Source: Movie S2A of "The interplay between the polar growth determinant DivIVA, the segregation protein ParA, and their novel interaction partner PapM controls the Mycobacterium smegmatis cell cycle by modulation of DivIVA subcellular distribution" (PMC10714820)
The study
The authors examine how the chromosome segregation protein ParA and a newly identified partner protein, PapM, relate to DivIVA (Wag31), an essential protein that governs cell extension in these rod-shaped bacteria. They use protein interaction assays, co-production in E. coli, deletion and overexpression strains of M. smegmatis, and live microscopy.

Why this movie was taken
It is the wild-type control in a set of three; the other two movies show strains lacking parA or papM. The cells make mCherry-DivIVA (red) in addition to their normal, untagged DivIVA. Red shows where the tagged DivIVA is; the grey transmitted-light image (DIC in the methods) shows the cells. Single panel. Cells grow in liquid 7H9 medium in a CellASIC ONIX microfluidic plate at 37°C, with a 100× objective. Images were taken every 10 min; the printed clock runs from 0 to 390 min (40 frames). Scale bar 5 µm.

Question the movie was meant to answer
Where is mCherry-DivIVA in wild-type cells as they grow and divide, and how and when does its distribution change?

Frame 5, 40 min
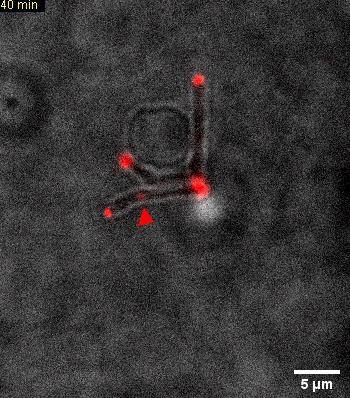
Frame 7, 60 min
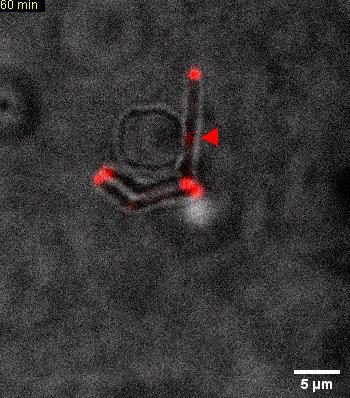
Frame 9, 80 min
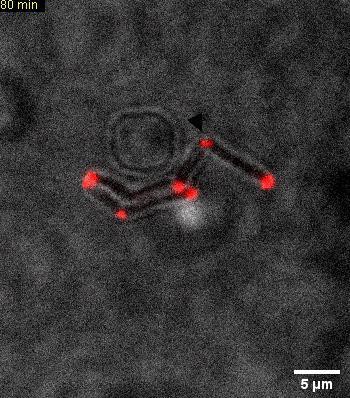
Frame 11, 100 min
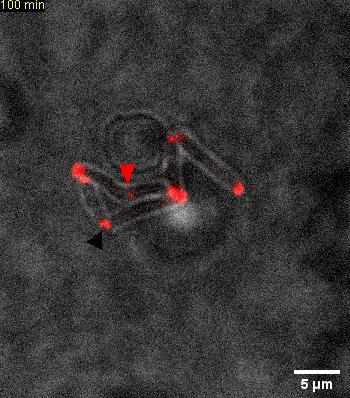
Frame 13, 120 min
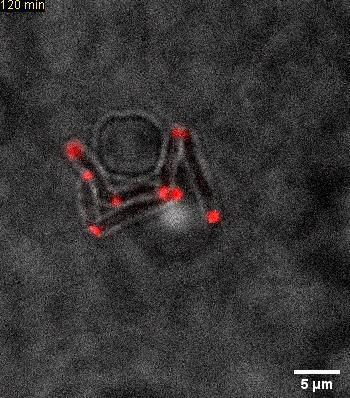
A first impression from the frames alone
Septal DivIVA seems timed from the previous septal DivIVA event rather than from visible separation. Seen, with about 10-20 min uncertainty per event: the lower cell recruits at about 40 min and its daughters at about 180 and 210-220; the upper at 60, its daughters at about 200 and 230; the inner lower at about 180-190, its daughters at 310 and 320; the inner upper at 200, its daughters at 330; the outer lower at 210-220, its daughters at about 340 and 350-360. Most recruitment-to-recruitment intervals are therefore about 120-175 min. The outer upper pair is the exception, at about 80 and 150 min. Intervals from visible separation to recruitment run from about 10 min (outer upper outer daughter) and 40 min (outermost lower daughter) to over 100 min. Six cells that parted from about 210 to 300 min all recruit within 310-340 min. Inference: an internal event, such as replication or septum closure, may set the DivIVA clock, with wall splitting a variable and later readout. The notes describe the scatter after birth but not this tighter interval.

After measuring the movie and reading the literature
Mid-cell DivIVA timing versus visible cell parting
In one wild-type movie (13 mother-daughter pairs from only 7 mother cells), the time from one mid-cell DivIVA spot to the next varied less than the time from visible cell parting to the next spot, but the evidence is too thin to say which event sets the timing, and two mutant movies pooled did not show the difference.

The tests that would decide this question could not be run: many mothers with both times paired, and markers of replication and septum closure. In the mutants, the contrast was present in one movie, reversed in the other and absent when pooled (ratios 1.34, 0.83 and 0.98). What follows is a small wild-type observation.

DivIVA arrives at mid-cell as the bacterium prepares new poles, and the wall splits later. The first reader proposed that the daughters' next septal DivIVA is timed from the mother's septal DivIVA rather than from visible parting.

The septal foci are real, and most onsets agree with the first reader's within 10-20 min. One founder, B, was left out: it recruits at 100 min and parts at 150 by the authors' triangles. Its daughter B2 recruits at about 240; B1 leaves the field with no clear focus after at least 140 min. A spot beneath the bubble at 190-230 min is more likely B1's pole.

In 13 of 14 daughters followed, from 7 mothers, recruitment to recruitment took 138 ± 23 min and parting to recruitment 82 ± 35 min. The SD ratio is 1.5-1.6 under three definitions of parting. Its bootstrap interval, 0.99-2.33, just includes no difference, and removing family A leaves 1.19.

One interval is the other minus a variable delay, so a larger spread is expected unless a long delay also lengthens the next interval. The slope of next interval on delay is -0.36 (-0.85 to 0.53), nearer a clock before parting than one at parting; but power is about 42%. Neither DivIVA, septum closure nor replication is shown to be the clock. Size may matter: the 80-min exception began as the longest half cell and its short sister took about 155 min. Added length, about 6 µm, does not depend on starting length, as an adder predicts, but the link of interval to starting length rests on that family.

The source paper already uses recruitment-to-recruitment as cell-cycle length (Fig 6B, 103 wild-type cells, range about 90-300 min) and plots recruitment-to-parting (Fig 6C, mean 69 min). It reports that losing ParA lengthens the delay but not the mean cycle. Replication restarting before division, with initiation as the next generation's checkpoint, is established. What remains new is the comparison of spreads within single families, which the authors' paired measurements could test.

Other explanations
1. Arithmetic. Parting-to-recruitment is recruitment-to-recruitment minus a variable delay, so it is the more variable unless a long delay also lengthens the next interval. This needs no recruitment clock. Against: none here. Likely to account for much of the contrast (about 70%); compatible with the main explanation.

2. Size or replication-initiation control. For: added length about 6 µm, CV 0.24, uncorrelated with starting length (r -0.08; 13 cells), as an adder predicts; the 80-min exception began as the longest half cell (9.8 µm), its short sister (6.4 µm) took about 155 min; interval against starting length r -0.59. Against: that r falls to about 0 without A2's daughter or family; length at recruitment (CV 0.15) is hardly steadier than time (CV 0.17). About 50% that it contributes.

3. Drift or start-up. Founder-generation intervals average 153 min (5 pairs), later ones 129 (8 pairs); family A's 20-min delay lies below the 40-100 min range of Fig 6C. Ratio 1.19 without A. About 50% that it contributes.

4. Scoring error in parting: snap, author mark and resolved foci differ by tens of minutes (family A: 70, 80, 110). It would inflate only the parting interval. Against: ratio stays about 1.6 with other definitions. About 40% that it contributes.

5. A clock started at parting: about 10%. For: delta-parA ratio 0.83. Against: slope -0.36.

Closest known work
Nearest: PMC10714820 (source, opened): same recruitment-to-recruitment interval, used as cycle length, plus recruitment-to-parting. Left as new: only the comparison of the two spreads and the slope on delay, in 7 mothers.

PMC5871693 (2018 review, opened in part): a fraction of M. smegmatis cells restart replication before division, more often and for longer when born large; separation is a fast mechanical snap; a parallel adder makes initiation the checkpoint for the next generation. Same: next cycle set by an internal event before parting. Differs: replication reporters, not septal DivIVA.

PMC5338351 (opened in part): new replication rounds start before cytokinesis, monitored with Wag31-GFP in work it cites. Differs: no comparison of variances in the passages read.

PMC12393619 and PMC5506092: search openings only, not opened. The primary papers cited by the review (Santi 2013, Logsdon 2017) were not opened.

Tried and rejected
- B1's 190-min focus as a septum: rejected as more likely a pole, because B1's length grows steadily only if that focus is its end.
- Two other definitions of parting: ratio about 1.6, so the choice of mark does not create it.
- Leaving out data: ratio about 2.0 without A2's daughter, 1.9 without A2's family, 1.2 without A.
- Fixed length at recruitment as a clearly better predictor than time: not supported (CV 0.15 against 0.17).
- Repeat in mutants: 1.34 in delta-papM, 0.83 in delta-parA, 0.98 pooled.
- Noise foci: background excess 0-4 in frames 1-33; later values come from cells entering that window and were ignored.
- Six literature searches on timing, size control and separation and one by title (37) showed no paper comparing the two variances; several returned mostly off-topic hits.

